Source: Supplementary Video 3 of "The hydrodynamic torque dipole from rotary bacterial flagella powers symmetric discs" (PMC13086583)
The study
The authors 3D-print micrometre-sized symmetric discs ("pucks"), let them settle on the bottom of a glass capillary in a suspension of swimming Escherichia coli, and test whether and how the bacteria move the discs.

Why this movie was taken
It shows a puck (radius 10 µm, about 6 µm high) with one straight channel, 2 µm × 2 µm in cross section, open at both ends and running along its diameter on the underside, facing the glass. The bath is dilute, so that the puck can be watched with a single bacterium in the channel. The yellow-orange disc is autofluorescence of the printing resin; the dark line across it is the channel and the dark dot is a printed mark for following orientation. Green is GFP in the bacterial bodies (strain MG1655); flagella are not labelled and cannot be seen. Single panel, spinning-disc confocal fluorescence, 10 frames per second, 41 frames, about 4 s, real time. Scale bar 20 µm.

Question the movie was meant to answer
Does the puck's orientation change while a single bacterium is in the channel, and if so, in which direction and how does this relate to the bacterium's position?

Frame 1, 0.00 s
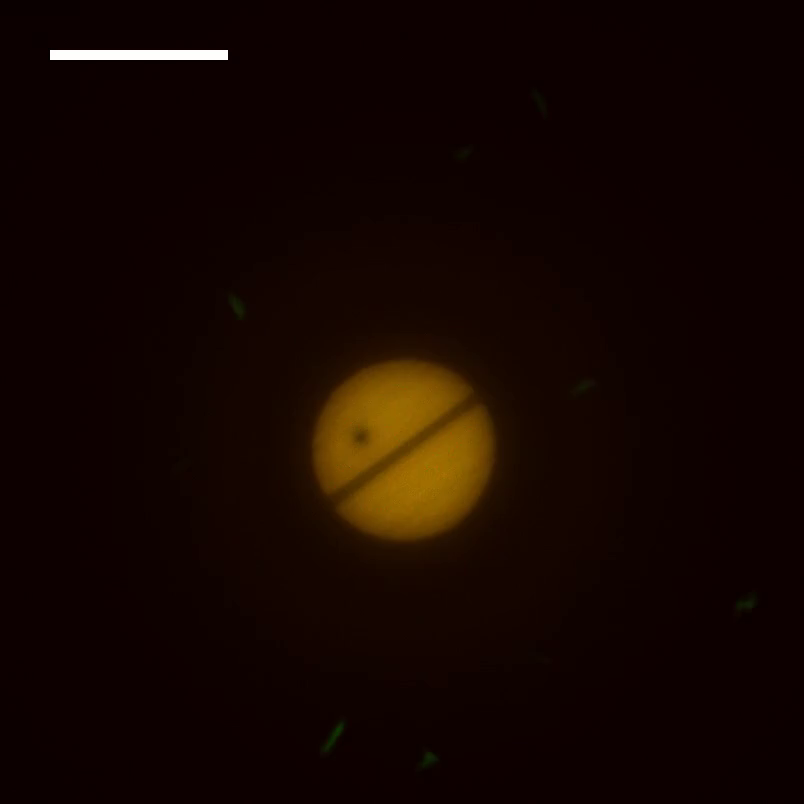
Each *E. coli* here is a chiral swimmer. Its flagellar motors, driven by proton flow, turn left-handed helical filaments that normally bundle behind the cell and push it forward, while the body counter-rotates to balance the torque. The swimmer therefore exerts no net force or torque on open fluid. Near glass, however, the oppositely rotating body and bundle are dragged sideways in opposite directions, and such cells are known to swim in circles, clockwise when seen from the liquid side.

The puck has no built-in handedness: its straight diametric channel favours neither rotation sense. The 2 µm bore should let a cell about 1 µm wide swim through but probably not turn round easily. The experiment asks whether one confined cell can turn the puck, either by pushing off-centre or by passing its opposed body and flagellar torques to the channel roof through the fluid.

At the start the channel seems empty, with no distinct GFP-labelled body along it, although resin autofluorescence could hide a faint one. A few bacteria are scattered in the bath, the nearest roughly 12 µm beyond one mouth and roughly aligned with the channel. A single frame cannot show its heading. The off-axis printed dot sets the reference orientation before any visible occupant.

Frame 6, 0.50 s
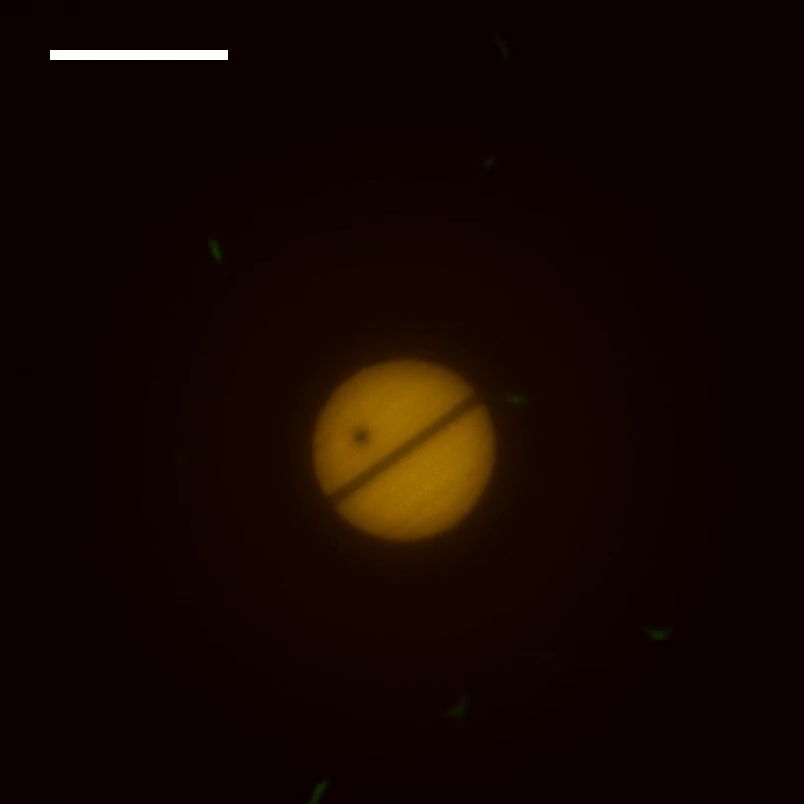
The nearest *E. coli* is swimming toward the channel rather than drifting. It covers about 7.5 µm in 0.5 s, roughly 15 µm/s with no clear slowdown, and ends about 4 µm from the mouth. That settles its heading and implies a working flagellar bundle pushing from behind, on the side away from the puck. Its path bends slightly, and its body, earlier nearly parallel to the channel, now lies at an angle to it, so entry may need a final reorientation, perhaps by wall contact or hydrodynamic attraction.

Several bath cells swim at similar speeds, about 12–20 µm/s, and some bodies swing between frames. This probably reflects body wobble against the rotating bundle, with out-of-plane tilt contributing.

The empty puck holds its orientation to about 0.1° for the first 0.4 s, a short baseline with no occupant. In the last 0.1 s its channel tilts clockwise by about 0.25°, while the swimmer is still outside. A torque from a cell under the roof cannot explain that start. Thermal rotation could, or perhaps flow driven by the approaching cell.

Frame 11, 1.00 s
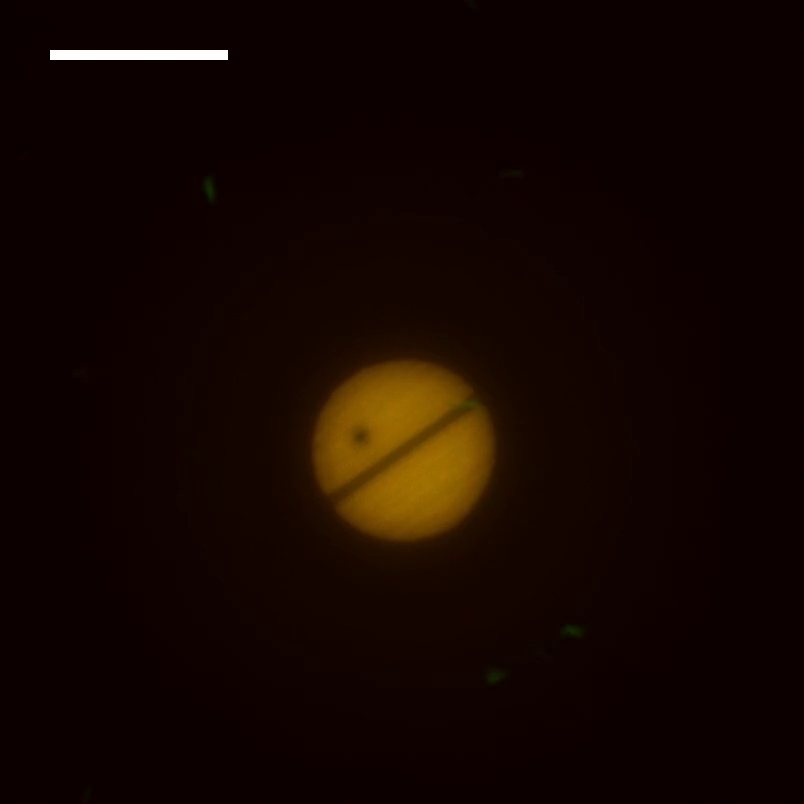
The single *E. coli* has now entered the channel, its body passing under the puck rim to about 9 µm from the disc's centre. It swam up to the mouth at about 15 µm/s, then advanced at only about 5 µm/s over the last 0.2 s, its body still skewed to the channel axis. Contact with the mouth wall while it realigns probably slows it, along with the extra viscous drag of a tight gap; its motors need not have weakened.

The puck turns clockwise by a further 0.3° as the cell closes on the mouth, then stops by 0.7 s and holds its orientation through the slow entry. The small turn thus comes before the body is under the roof, and entry itself adds nothing visible. The unlabelled flagellar bundle, typically several micrometres long, probably still trails outside the mouth, so mainly the counter-rotating body is beneath the roof. If a steady couple needs both body and bundle to drag the roof, that coupling is only beginning.

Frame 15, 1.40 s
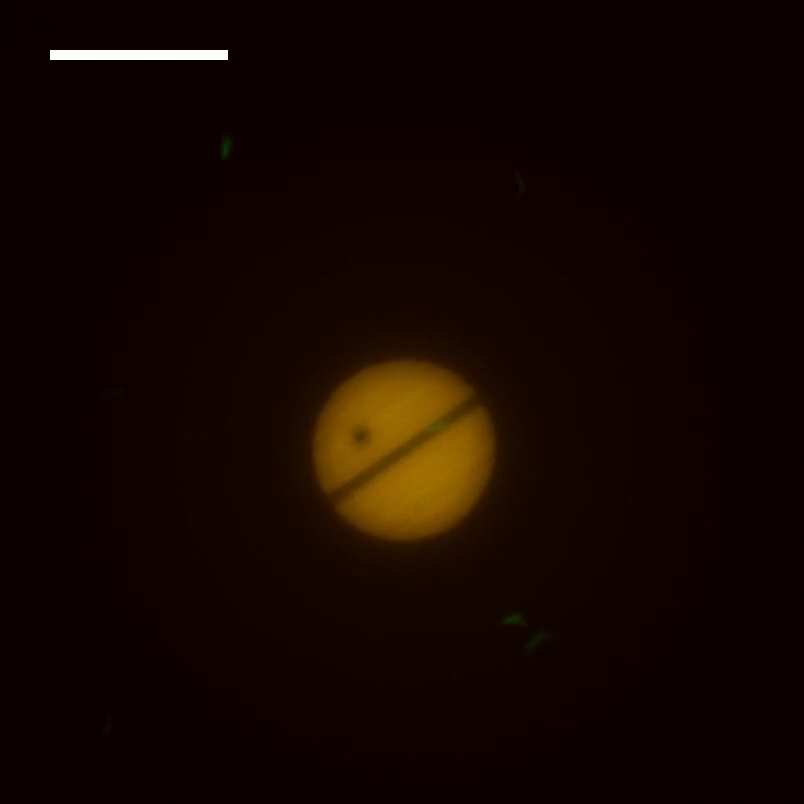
The *E. coli* is now swimming steadily inward along the channel, still on the entry side. Its body advances from about 9 to 4.5 µm from the disc's centre in 0.4 s, roughly 11 µm/s, and lines up with the bore soon after entry. It has recovered much of its earlier speed, so the slowdown at the mouth was probably a brief alignment or contact effect rather than failing motors. Its body looks slightly skewed again by the end, perhaps wobbling within the loose-fitting channel.

The puck begins to turn clockwise again, by about 0.4°, nearly all of it after 1.1 s and gathering pace as the cell moves deeper. Swimming along a diameter gives thrust no lever arm about the centre, so a torque from this cell must come from sideways forces on the roof or walls. Much of the unseen bundle has probably followed the body inside, where their opposite rotations could supply such forces. The timing fits that idea, but so small a turn could still be thermal.

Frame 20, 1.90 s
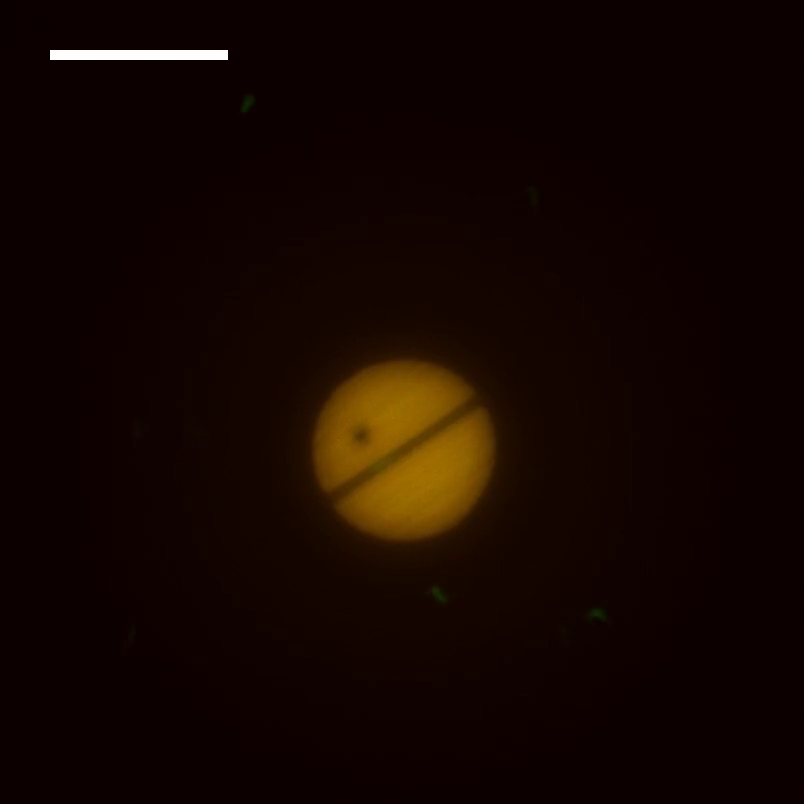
The *E. coli* has swum through the middle of the puck and is now in the far half of the channel. Its body goes from about 4.5 µm before the centre to 3 µm beyond it, crossing between 1.7 and 1.8 s. It barely advances for the first 0.1 s, then speeds up to nearly 20 µm/s through the middle, as fast as cells in the bath, although its faint outline against the resin makes these speeds rough. Brief wall contact may explain the slow phase. Confinement has clearly not stalled its propulsion.

The puck turns clockwise by about 0.9°, most of it between 1.4 and 1.6 s as the cell leaves its slow phase, and it does not turn back as the body passes the centre. An off-centre push in one sideways direction would change sign there. If body and bundle instead drag the roof sideways in opposite directions, they form a couple whose sense is the same on both sides. That is the likelier source of the turn, although one passage cannot separate it from chance.

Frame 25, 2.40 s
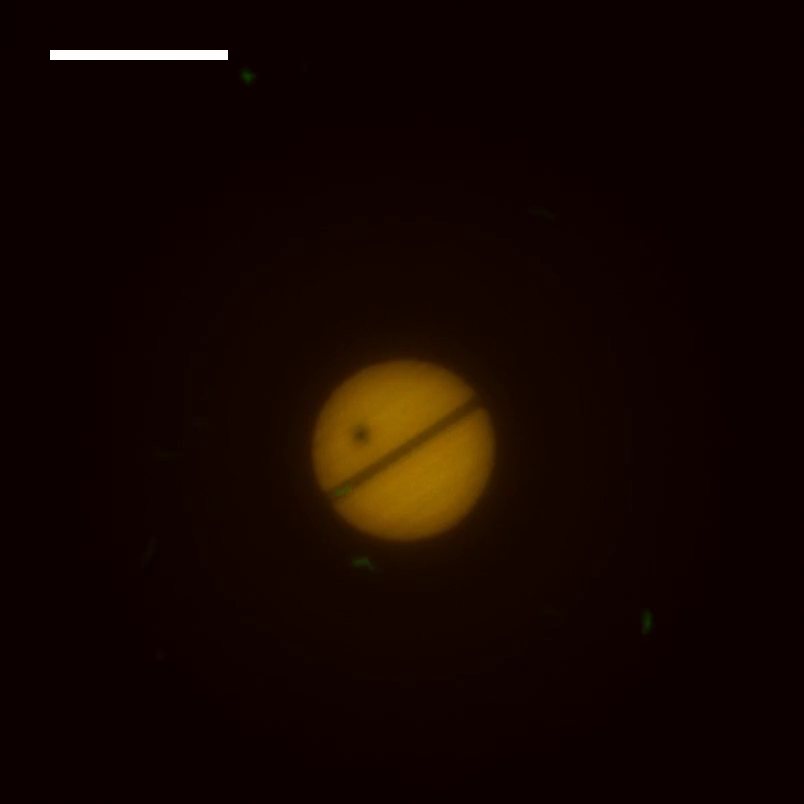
The *E. coli* has kept swimming in one direction and has nearly reached the exit. Its body moves from about 3 to 8.5 µm beyond the puck's centre, roughly 11 µm/s, slower than its run through the middle. A bath cell passing 3–7 µm from the rim swims faster, about 18 µm/s. Drag from the channel walls may slow the confined cell, but its speed varies along a bore of constant width, so changing wall contact or body wobble must matter too. In other work, non-tumbling *E. coli* slowed only in tunnels narrower than about 2.3 µm (PMC7214458), so a 2 µm bore is near that limit.

The puck turns clockwise by a further 0.7°, nearly all of it before 2.2 s, then almost stops as the body nears the exit. The sense is the same as when the cell was in the entry half. The unseen bundle probably trails back toward the middle, so body and bundle should both still be dragging the roof, in opposite directions. Why the turn fades before the body has left is unclear; chance or a changing gap to the roof could do it.

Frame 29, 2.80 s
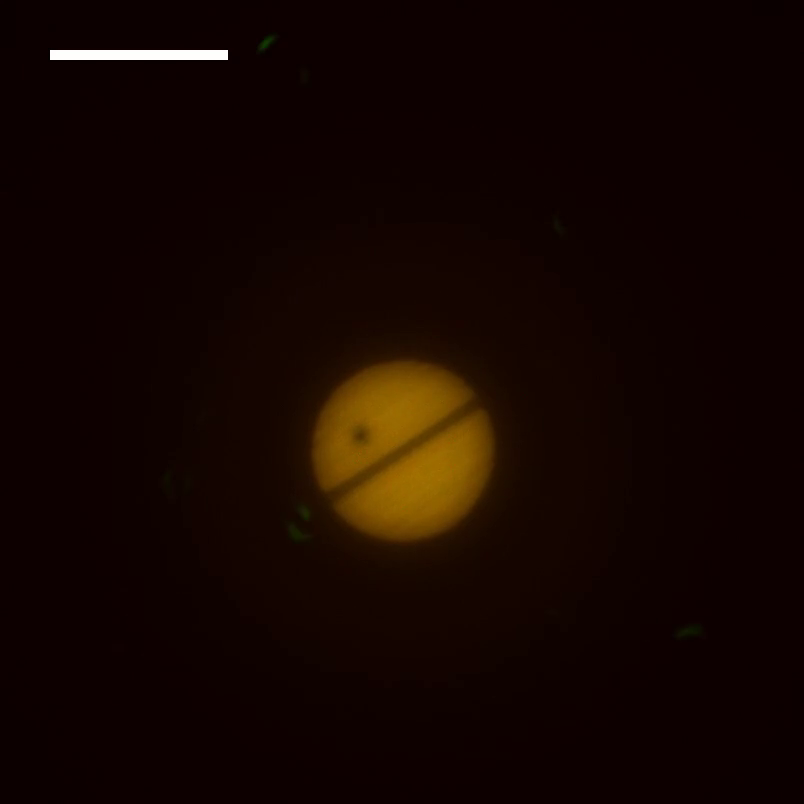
The *E. coli* has swum right through and out of the channel without reversing. Its body straddles the rim at about 2.6 s, is clear of it by 2.7 s, and ends roughly 3 µm beyond the mouth, averaging about 12 µm/s. Once free of the walls it swings away from the channel axis, perhaps through body wobble or drag from the nearby glass. Another cell, swimming at about 20 µm/s, closes to within 2–3 µm, so flow between the two could contribute.

The puck reaches its furthest clockwise turn, about 2.7–2.8° from the start, near 2.5 s and then holds it to within about 0.1° while the body leaves. The end of the turn thus roughly matches the loss of the body from under the roof, as expected if the couple needs body and bundle together. The unseen bundle is probably several micrometres long, so its rear may still lie in the exit half. There it would drag the roof without the body's opposing share, a torque of the opposite sense, but no backward turn is visible yet.

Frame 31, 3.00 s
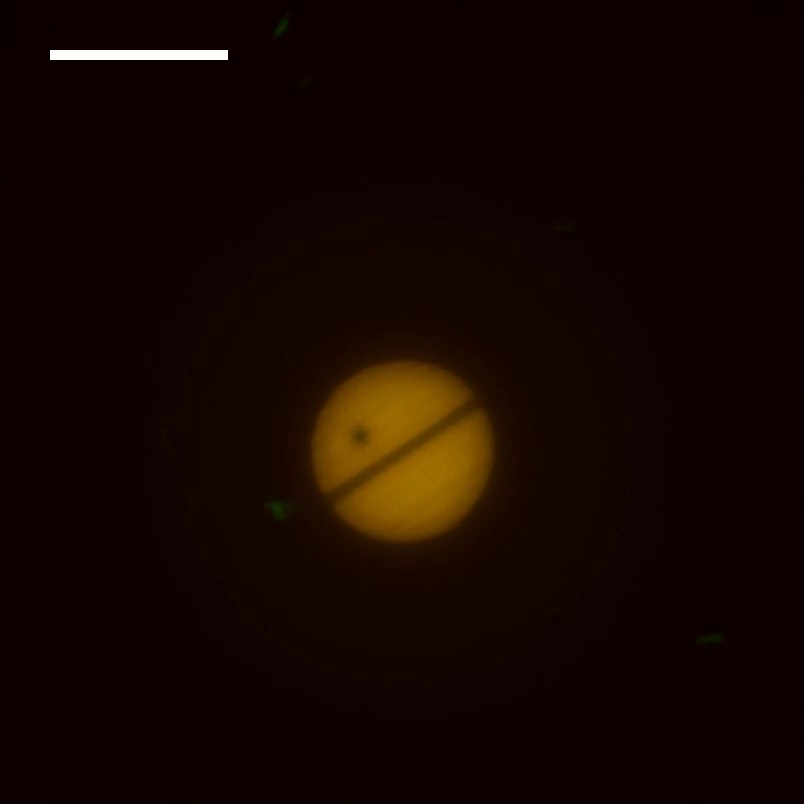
The exited *E. coli* is swimming away from the puck and has met the second cell, about 5 to 6 µm beyond the mouth. The second cell closes in at about 20 µm/s at first, and the gap between the body centres shrinks from about 2.5 to 1.5 µm before the two can no longer be told apart. They may be touching or crossing at slightly different heights. The exited cell averages roughly 12 µm/s but has veered well off the channel axis. Circling near glass, contact with the neighbour or flow between the two could each bend its path, and this short stretch cannot separate them.

The puck now turns back, counterclockwise, by about 0.4° in 0.2 s: both channel arms and the mark shift together. The body is outside, but the rear of its unseen bundle may still reach under the exit half. Dragging the roof there alone, without the body's opposing share, it should turn the puck the opposite way from the pair. That is a guess; flow from the two cells beside the mouth, or thermal rotation, could also do it.

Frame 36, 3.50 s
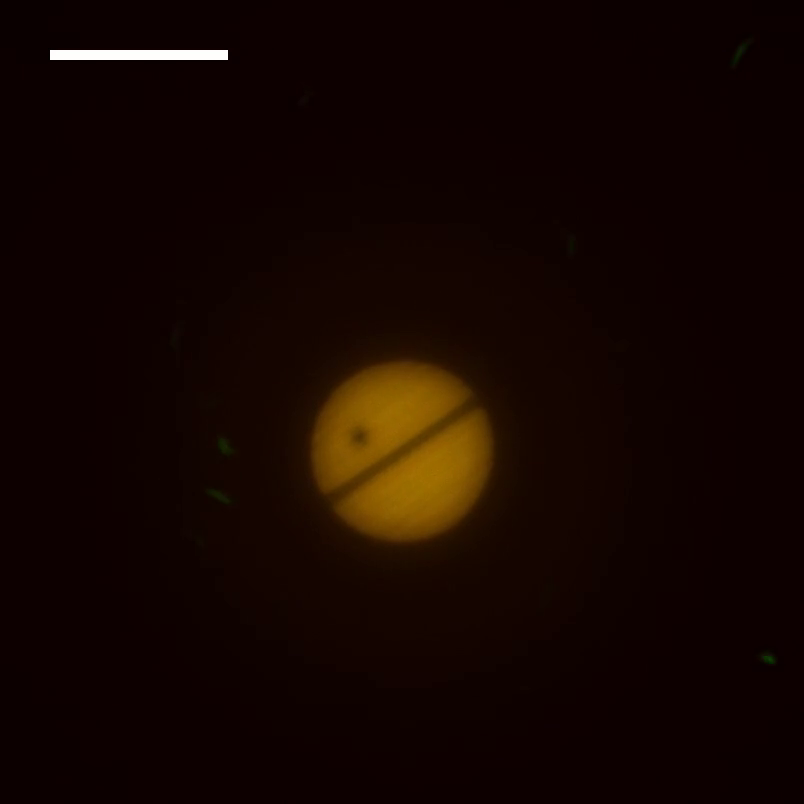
The two *E. coli* part after a brief encounter and both keep swimming, so they neither stick nor stay entangled by their flagella. Their bodies become distinct again by 3.1 s and end nearly 6 µm apart, 10–11 µm beyond the puck's rim. Because they merged, which one came through the channel is uncertain. Both now average roughly 17–18 µm/s, close to the fastest stretch inside the channel. One path bends clockwise by several tens of degrees, as expected if the nearby glass steers a chiral swimmer; the other runs nearly straight after they part. Lingering flow between them could also contribute.

The puck keeps turning back, counterclockwise, by a further 0.7° until about 3.3 s, then stops. By then both bodies are about 8 µm beyond the rim, so only the tip of a long bundle could still reach the exit mouth. Stopping as the cells move out of reach fits a torque from their bundles or flow, since without inertia at this scale the puck should stop once the drive ends. Chance thermal rotation is not excluded. It keeps about 1.6–1.7° of clockwise turn.

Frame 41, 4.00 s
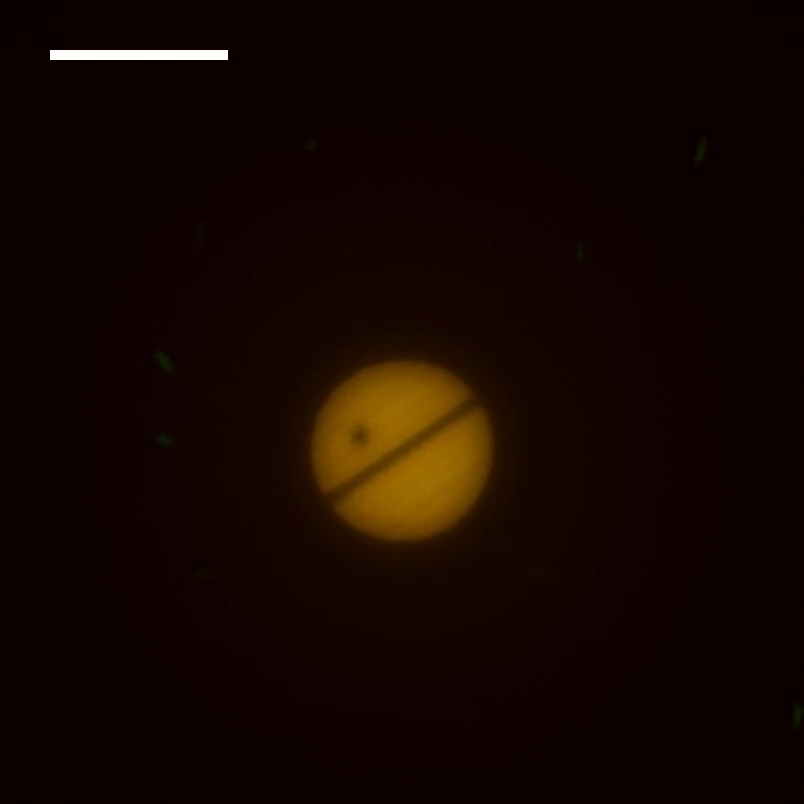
Both *E. coli* keep swimming away from the puck. They cover about 17–18 µm/s over the first 0.4 s and end roughly 17–18 µm from the rim, well beyond the reach of their flagellar bundles. One path bends a little further clockwise at first, as expected of a chiral swimmer near glass, though the viewing side is not stated; the other is almost straight. One body shortens, probably tilting out of plane. Most cells make a roughly doubled last step, so a skipped frame is likelier than a shared burst of speed.

The channel shows no new occupant, and the puck holds its orientation to within about 0.1°. It is as still as before the first cell came near, and thus turns only while cells are inside the channel or close to a mouth. It rests about 1.7° clockwise of where it began, because part of the turn gained during the transit was lost after the cell left. Longer or repeated occupancy would test whether a cell inside drives a steady clockwise turn.

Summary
E. coli* swims by turning a left-handed flagellar bundle against a counter-rotating body. Under a close roof, body and bundle should drag the surface sideways in opposite directions, giving the puck a couple even though the cell carries no net torque. A single cell approached an apparently empty channel at about 15 µm/s, slowed while entering (0.8–1.0 s), crossed the middle between 1.7 and 1.8 s at nearly 20 µm/s, neared the exit at 2.4 s and was clear by 2.7 s. It never reversed. By 3.0 s it had met a second cell, and both then swam away.

The puck was still to about 0.1° until 0.4 s. It turned clockwise, as displayed, by about 0.6° as the cell reached the mouth, paused during entry, and turned about 2° more while the cell swam through, to 2.7–2.8° near 2.5 s. It paused as the body left, turned back counterclockwise by about 1.1° between 2.8 and 3.3 s, and then stayed still, about 1.7° clockwise of its start.

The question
Yes, the orientation changes. With the cell inside, the turn is clockwise, about 1.1° while the body is in the entry half and 1° in the exit half. Its sense therefore does not depend on which side of the centre the body lies, which fits a body–bundle couple better than an off-centre push that changes sign. The rate is uneven, with bursts before the centre and beyond it, and shows no simple relation to position. One passage is suggestive rather than conclusive: a smaller clockwise turn came before entry, the puck turned back after exit, and a channel-free puck in a much denser bath (Video 1) wandered by a degree or two over similar times. The paper's four-chamber puck (Video 2) supports the direction: it turned clockwise throughout at about 10°/s, or 2.4°/s per cell, against roughly 1.4°/s here.

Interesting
1. The puck turned back just after the body left, when the rear of the unseen bundle may still have lain under the exit half. A bundle dragging the roof there alone should give a torque opposite to the couple. Low confidence, because a second cell was beside the mouth and thermal rotation is possible. Labelled flagella and many exits would test it.

2. Several cells in the bath curve clockwise, the sense of the puck's turn during the transit. *E. coli* is known to circle clockwise near a solid surface seen from the liquid (PMC13078776), and the same body–bundle couple should turn a roof above it in that sense. Moderately sure. Cells with right-handed filaments should reverse both senses; cells with paralysed motors should abolish both.

3. The cell averages about 12 µm/s in the channel, against about 15 µm/s on approach, yet nearly matches bath cells in the middle. Slow phases at the mouth and part-way in, rather than a constant wall drag, lower the average. Non-tumbling *E. coli* in 2.3 µm tunnels swam about 10% faster than when free and slowed only in tighter ones (PMC7214458). Moderately sure. Many transits in channels of varied width would test this.

